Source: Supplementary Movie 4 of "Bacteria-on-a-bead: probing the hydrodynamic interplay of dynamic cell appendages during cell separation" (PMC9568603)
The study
The authors image late-dividing (predivisional) cells of the bacterium Caulobacter crescentus, fixed to small beads or to glass, to examine what the flagellum and pili do around cell separation. A predivisional cell has a stalked mother side, attached by an adhesive holdfast, and a crescent-shaped daughter side (future swarmer cell) with one flagellum and pili at its free pole.

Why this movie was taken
In the bead experiments the bead and mother cell can themselves move. Here a wild-type (NA1000 hsfA+) predivisional cell is attached directly to the glass of a microfluidic device, a support that cannot turn. Bright field, no fluorescent marker; growth medium is PYE, without flow. Glass-attached cells were recorded at 200-300 Hz; the movie has fewer frames. Single panel; scale bar 2 µm. The printed clock runs from 00:00 to 31:00; its unit is not stated, but is probably seconds and hundredths.

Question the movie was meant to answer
How do the two sides of an attached predivisional cell behave, together and relative to each other, around the time of cell separation?

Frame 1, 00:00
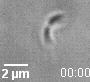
This is a *Caulobacter crescentus* cell late in an asymmetric division, with two different halves still sharing one envelope. The mother half carries a stalk whose holdfast, a polysaccharide-rich adhesive, grips the glass. The future swarmer has a flagellum and pili at its free pole. From other work, FtsZ and the division machinery draw the envelope inward and build new wall at midcell. The cytoplasms become separate before the last envelope link breaks, so the daughter's motor, driven by proton flow, can already turn while the halves remain joined. Flagellar torque must be balanced by counter-rotation of the daughter body, which the joint either passes to the mother or takes up by bending and twisting. Because the glass cannot turn, this movie tests how much the two halves move together or independently as that joint thins.

At the start, division is well advanced but the halves are still in line: two dense bodies, together about 3 µm long, continue one crescent across a narrow, pale waist. The lower body fades toward its far pole, probably because the cell tilts out of focus. The stalk, flagellum and pili are not resolved, so I cannot yet tell which half is the mother; the half that swings more freely should be the daughter. One frame cannot show whether the motor is running.

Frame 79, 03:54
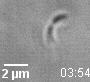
The two halves are still mechanically one unit: the joint passes motion between them instead of absorbing it. The whole crescent rocks sideways by about 0.3 µm and returns, with both bodies shifting the same way and the angle between them barely changing. The waist stays narrow and pale, so I see no sign that the envelope link has loosened. The holdfast probably allows this rocking through a flexible stalk attachment, even though the glass is fixed.

The lower body loses contrast and partly recovers while the upper stays sharp, so the lower half probably tilts through focus. The upper body travels slightly farther, which weakly suggests that the anchored mother is the lower half, but the difference is too small to decide. Flagellar torque could drive the rocking, but so could thermal motion of a tethered cell. These widely spaced views cannot give a rotation rate or direction, and no sustained turning of one half against the other is evident.

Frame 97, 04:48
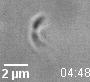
The predivisional cell now swings widely on its anchor, still as one coupled unit. It first drifts about 0.5 µm one way, then reverses and sweeps the upper body back by over 2 µm, most quickly between 04:30 and 04:36. Both halves turn in the same sense and the waist follows, so the joint still carries load between them. The angle between the halves changes only modestly, and tilt could explain that.

The far end of the lower half moves much less than the upper body, as expected if the pivot lies there. This strengthens the view that the lower half is the stalked mother, its holdfast fixed while the stalk or its attachment flexes, and the upper half is the future swarmer.

A swing this large and fast makes thermal motion alone less likely than before; flagellar thrust and torque probably contribute. The reversal could reflect a motor switch or elastic recoil, but the flagellum is not resolved. The halves have not separated.

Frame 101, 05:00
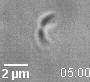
The predivisional cell is still moving as one hinged unit, swinging toward the concave side of its crescent. Both halves turn the same way by about 10-15° and the angle between them hardly changes, so the remaining envelope link still passes bending load from one half to the other. Travel decreases along the cell, from about 0.8 µm at the upper body to 0.4 µm at the far end of the lower half. This again supports a holdfast anchor at or beyond that end, with the lower half as the mother.

Most of the motion comes after 04:54. The mother half darkens while the presumed swarmer pales slightly, so the cell probably also tilts or rolls through focus. The motor could be driving this swing, but if the clock is in seconds, a turn this small is also within reach of thermal motion on a loose tether. The narrow waist persists, and the halves neither part nor turn independently.

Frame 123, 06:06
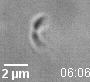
The predivisional cell is now swinging back and forth as one tethered body, probably driven by its flagellar motor. It moves toward its concave side by 05:24, back by 05:36, farther out by 05:48, then past its starting place by 06:06. If the clock reads in seconds, repeated sweeps of 1-2 µm in fractions of a second are too large for thermal motion to be the likely sole cause.

In the last return, the presumed swarmer travels about 2.4 µm, the mother half about 1.7 µm and its far end only about 1 µm. This places the pivot beyond the visible mother pole, as an unresolved, flexible stalk held by its holdfast would. Motor reversals could produce the alternation, but so could a body circling on its tether in three dimensions; the mother's changing contrast shows that tilt or roll contributes.

Both halves swing together. The bend at the waist stays between about 57° and 68° throughout, so the joint transmits load almost rigidly, with no separation.

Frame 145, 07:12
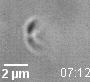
The predivisional cell keeps rocking on its tether, but over a shorter range and still as one linked unit. The presumed swarmer swings about 0.5 µm toward the cell's convex side by 06:18, returns past its starting place by 06:36, then drifts back and ends about 0.7 µm from where it began. The mother's far end shifts only about 0.4 µm, again consistent with a flexible holdfast-stalk anchor beyond that pole.

The mother half's focus follows the swing: it is dark at 06:06 and 06:36, when the cell lies toward its concave side, and pale when the cell lies the other way. Side-to-side motion therefore appears coupled to tilt or roll, which favours a wobbling path in three dimensions over flat rocking, so motor reversals are not needed to explain each turn. Flagellar torque probably contributes, but swings this small could also be partly thermal.

Both halves turn in the same sense. The waist angle varies no more than before, so the joint shows no clear weakening.

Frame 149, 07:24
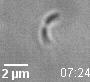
The predivisional cell makes another fast swing toward its concave side, and the two halves again turn almost as a rigid body. Each rotates about 25-30° in the same sense, leaving the waist angle nearly unchanged, so the remaining envelope link still carries bending load.

The presumed swarmer moves only about 0.4 µm by 07:18, then about 1.5 µm by 07:24. The clock's second field rolls over at 60, so if its first field is seconds most of this turn takes about 0.1 s, probably too fast for thermal motion alone and more consistent with a flagellar contribution; if that field is minutes, the argument from speed fails. Over the whole interval the swarmer travels about 1.9 µm and the mother's far end about 0.9 µm; simple rotation would put the pivot roughly 2 µm beyond that pole, where a stalk and holdfast could lie.

The mother half fades further by 07:18, then darkens as the cell reaches its concave side, supporting the link between swing and tilt or roll. The halves remain joined.

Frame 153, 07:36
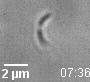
The predivisional cell reverses direction, and its two halves still travel together, so the remaining envelope link keeps carrying load. By 07:30 both halves have moved about 0.3 µm farther toward the concave side. By 07:36 the presumed swarmer has swung back about 0.9 µm, with the mother half turning the same way. The first step is nearly a sideways shift, with the mother's far end moving almost as much as the swarmer, so the whole body is displaced on its tether, probably by flexing at the stalk or its attachment, rather than turning about one fixed hinge.

The mother half pales at the concave extreme and darkens on the return, opposite to the pattern I described earlier. Tilt or roll is therefore not locked to swing direction, which fits an irregular three-dimensional wobble better than a simple repeated path. Flagellar torque, elastic recoil and thermal motion could each contribute to this modest reversal. The pale waist persists, with no separation or clear independent turning.

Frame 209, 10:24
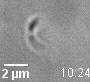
The predivisional cell keeps swinging on its stalk-side anchor, and it begins to linger on its convex side between abrupt excursions. The presumed swarmer lies about 1.2 µm toward that side at 08:00, jumps about 1.7 µm toward the concave side between 08:12 and 08:18, and drifts back. It then stays within about 0.3 µm from 08:48 to 09:30, swings back by about 10:00-10:06 and ends about 1 µm out. The bend between the halves stays near 60-70° whenever both are sharp, so the joint still makes them move together. From start to end the swarmer turns only about 10°, and the mother's far end shifts least, again pointing to a pivot beyond that pole.

The mother nearly fades at the convex positions while the swarmer stays dark, then regains contrast on most returns; at 10:00 the swarmer pales instead. The halves therefore probably tilt through different heights. A sudden departure followed by a slower return could be a motor switch working against an elastic tether, since in free swarmers the motor alternates between two rotation directions (PMC4302598), but thermal motion is not excluded.

The mother's fading is loss of focus, not separation: the crescent reappears intact.

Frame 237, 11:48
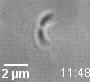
The predivisional cell makes two wide swings toward its concave side, leaving quickly each time. The presumed swarmer holds until 10:36, jumps about 1.4 µm by 10:42 and reaches its concave limit by 10:54. It returns about 2.2 µm by 11:24, then jumps about 1.9 µm toward the concave side by 11:30, comes back 1.3 µm by 11:42 and swings out again by 11:48. The mother's far pole travels roughly half as far on the large return, again placing the anchor beyond it.

The crescent is bent about 10° more tightly near the convex extreme, at 11:12-11:18, than on the concave side. The mother's focus also changes over these swings, so roll or tilt could explain this as well as slight flexing at the joint. Both halves still turn together and remain joined.

One single-step jump of nearly 2 µm, from a place where the cell had just slowed, is more like a switched drive or a released elastic load than thermal wandering. Flagellar driving remains probable, not proven.

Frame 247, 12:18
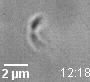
The predivisional cell reverses several times on its tether, and the remaining envelope link still makes both halves follow each turn. The presumed swarmer swings about 0.7 µm toward the concave side by 11:54, back about 1.2 µm by 12:00, and about 1 µm toward the concave side again by 12:06. It then returns through 12:12 and ends about 1 µm toward the convex side of its starting place by 12:18. Over the whole interval the swarmer turns only about 10-15° and the mother turns in the same sense, while the mother's far pole moves least.

The mother half pales at both extremes, at 11:54 and 12:06 on the concave side and 12:18 on the convex side, and is dark in between, at 12:00 and 12:12. One explanation for the inconsistent focus pattern in earlier notes is that she tilts or rolls out of focus in opposite directions at the two ends of a swing. The shorter, darker swarmer at 12:18 also fits tilt. An inclined, motor-driven wobble is therefore plausible, but irregular thermal rocking is not excluded. The waist persists, and I see no sustained independent turning or separation.

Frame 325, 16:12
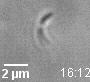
The predivisional cell now spends most of its time parked on its convex side, leaving it in sudden swings, with the joint still carrying both halves together. The presumed swarmer moves about 1 µm to that side and stays within about 0.3 µm from 12:42 to 13:42. It jumps 1.5 µm toward the concave side by 13:54, is near its starting place at 14:12, and settles out again from 14:36 to 15:48. From 15:54 it swings back once more, ending about 2.3 µm from its resting place. Over that last sweep both halves turn roughly 30-35° in the same sense, while the mother's far pole moves only about half as far, as expected for a pivot beyond it.

The mother fades at the convex positions, is sharp at 14:12 midway, and pales again at 16:12. This supports the idea that she tilts out of focus at both ends of the swing. The swarmer also looks shorter at the convex end, so it probably points partly out of the plane there. Long stays with brief escapes suggest a balance, such as steady flagellar thrust against an elastic tether, upset by a motor switch; transient pilus contact with the glass is another possibility. At 14:12 the narrow waist is intact, and the bend is still about 64°.

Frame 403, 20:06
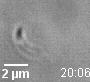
The predivisional cell makes one of its widest swings and then returns to its convex-side resting place for a long stay, with both halves still coupled. The presumed swarmer jumps about 1.9 µm farther toward the concave side by 16:18, with the bend at the waist still about 60°, then sweeps back about 3.4 µm by 16:42. From 17:30 through 20:06 it stays within roughly 0.3 µm. Both halves end rotated about 40-45° in the same sense.

The mother stays out of focus, showing only diffraction fringes, while the swarmer remains dark and looks shorter. The cell therefore probably holds a persistent tilt, with its halves at different heights. Steady flagellar thrust balanced by an elastic tether could hold it there; so could a motor pause at the tether's rest position, or pili or flagellum touching the glass. In other work, pili are already extending and retracting before the daughter separates (PMC6581867). Such small scatter argues against a freely jiggling, loose tether.

The mother's blur hides the waist, so the pale gap is not evidence of separation; her continued alignment with the swarmer suggests the link persists.

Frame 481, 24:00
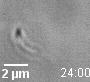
The predivisional cell stays at its convex-side resting place except for one brief, abrupt excursion, with both halves still coupled. The presumed swarmer remains within about 0.4 µm of its resting position until 22:30, jumps about 1.5 µm toward the concave side by 22:36, is still out at 22:42-22:48, and is nearly back by 22:54. It ends only about 0.1 µm from where it began.

From 22:36 to 22:48 both bodies and the narrow waist come back into view along one crescent, so the mother's earlier fading was defocus, not separation. The swarmer also looks longer there, as expected if it lies flatter. The bend is about 52-57°, perhaps 10° less than earlier; roll could explain this as well as slight yielding of the joint.

The quick return favours a preferred tilted position rather than firm adhesion. An elastic stalk or joint balanced against flagellar thrust could restore it, though intermittent contact of pili with the glass remains possible. By 24:00 the resting swarmer has shortened to a compact spot while the mother keeps the same direction, with a bright centre. The swarmer therefore probably points more steeply out of the plane, by roll of the whole cell or bending at the waist. The link cannot be judged directly there.

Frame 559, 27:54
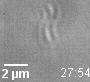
The predivisional cell again holds its tilted resting position, then leaves it gradually in what looks like a circling motion out of the plane. The presumed swarmer stays within about 0.4 µm through 26:36 and moves about 1 µm by 27:12, still a compact spot as if seen nearly end-on. It then loses its dark core from 27:24 and sweeps nearly 3 µm toward the concave side by 27:54. The mother rotates about 30° in the same sense and her far pole moves roughly half as far, again placing the stalk-side anchor beyond it.

During the sweep both halves show similar bright-centred fringes, unlike the dark, sharper bodies of earlier swings. They probably lie at similar heights outside the focal plane, so the whole cell has rolled or lifted on its tether and crosses at a different height than before. A change in flagellar thrust, such as a motor switch, or release of a weak pilus or flagellum contact with the glass could start this.

From 27:36 the fringes no longer trace the usual smooth C: the two halves look offset, more like a shallow S. A rigid flat crescent would not show this, so the swarmer may have begun to twist relative to the mother, but defocus makes this uncertain. Blur hides the waist, so separation cannot be claimed.

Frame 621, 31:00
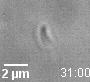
The daughter loosens from the mother and then breaks free. Until 29:36 the joined pair still circles on its tether. It returns dark and sharp from the concave side at 28:12-28:36, reaches the convex side by 28:48, then crosses again out of focus by 29:24, repeating the previous circuit in the same sense but faster. Different heights out and back make this a gyration, not flat rocking. The bend is only about 25° at 28:12, against about 65° through most of the movie, so the joint has probably begun to yield, though roll contributes.

From 29:42 to 30:42 the halves move independently. The swarmer swings back and forth through about 40° and its curve flips from one side to the other, opposing the mother's at 30:06 and 30:30. The mother keeps her place and curvature. A rigid crescent cannot do this. The swarmer is therefore probably rolling about its long axis on a soft link, as counter-rotation to its flagellum would cause. The views are too sparse for a rate or direction. The narrow waist still joins them at 30:42.

By 30:48 the swarmer is gone and one body lies where the mother was, at her angle. This identifies the anchored half. By 30:54 she has turned about 25° and moved nearly 1 µm toward the concave side, probably as her tether recoils once the swarmer's load is lost. Wall hydrolases presumably cut the last link; the break itself is not seen.

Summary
A predivisional *Caulobacter* joins an anchored mother to a flagellated daughter through a thinning envelope link. The holdfast grips the glass, while the motor's thrust and torque probably drive the cell body against a compliant tether. At 00:00 the halves form one crescent with a narrow waist. They rock slightly until about 04:00, then swing repeatedly over 1-3.4 µm through 16:42, the upper half travelling farthest and the lower half's far pole least. From about 12:42 the cell increasingly rests in one tilted, convex-side position, holding it from 17:30 to 26:36 apart from a brief excursion at 22:36-22:48. It then gyrates on its tether, circling twice in the same sense between about 26:48 and 29:36. From 29:42 to 30:42 the daughter turns independently of the mother while still joined. By 30:48 she has gone, and the mother recoils nearly 1 µm.

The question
The movie shows three kinds of behaviour in turn. First the halves move as one bent unit: whenever both are sharp before 16:36, the bend averages 64-66° and varies by only a few degrees, and both turn together in the same sense. Next, the joint seems to yield: the bend is 52-57° at 22:36-22:48 and about 25° at 28:12, although roll contributes. Then, at 29:42-30:42, the daughter swings through about 40° and her curvature flips sides while the mother stays put. This fits rotation of the daughter about her long axis on a softened link, driven by counter-rotation to the flagellum. Separation falls between 30:42 and 30:48, with the break itself not seen. The flagellum is not resolved and the views are too sparse to give a rotation rate or direction.

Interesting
1. The cell rests in a tilted position for long periods and leaves it abruptly (13:54, 15:54-16:18, 22:36). Thrust balanced by tether elasticity, upset by motor switching, or reversible pilus contact could explain it. I am sure of the pattern, unsure of its cause. Compare cells lacking pili (Δ*pilA*), motor torque (Δ*motA*) or motor switching, with labelled flagella and the full frame rate.

2. The mother moves nearly 1 µm and turns about 25° once the daughter leaves. Daughter load had probably bent the stalk or its holdfast attachment, which then sprang back. I am fairly sure of the movement, less of elastic recoil, since one body could also wobble there. Record longer after release, image the stalk and label the holdfast with fluorescent lectin.

3. The link loses stiffness before it breaks: independent turning lasts at least from 29:42 to 30:42. In other work, pili holding a surface straighten late predivisional cells (PMC6581867), but pulling alone would not flip the daughter's curve repeatedly. Whether torsion helps break the last link is open. Compare the time from first independent turning to release in motile and paralysed-flagellum cells, with an envelope label.

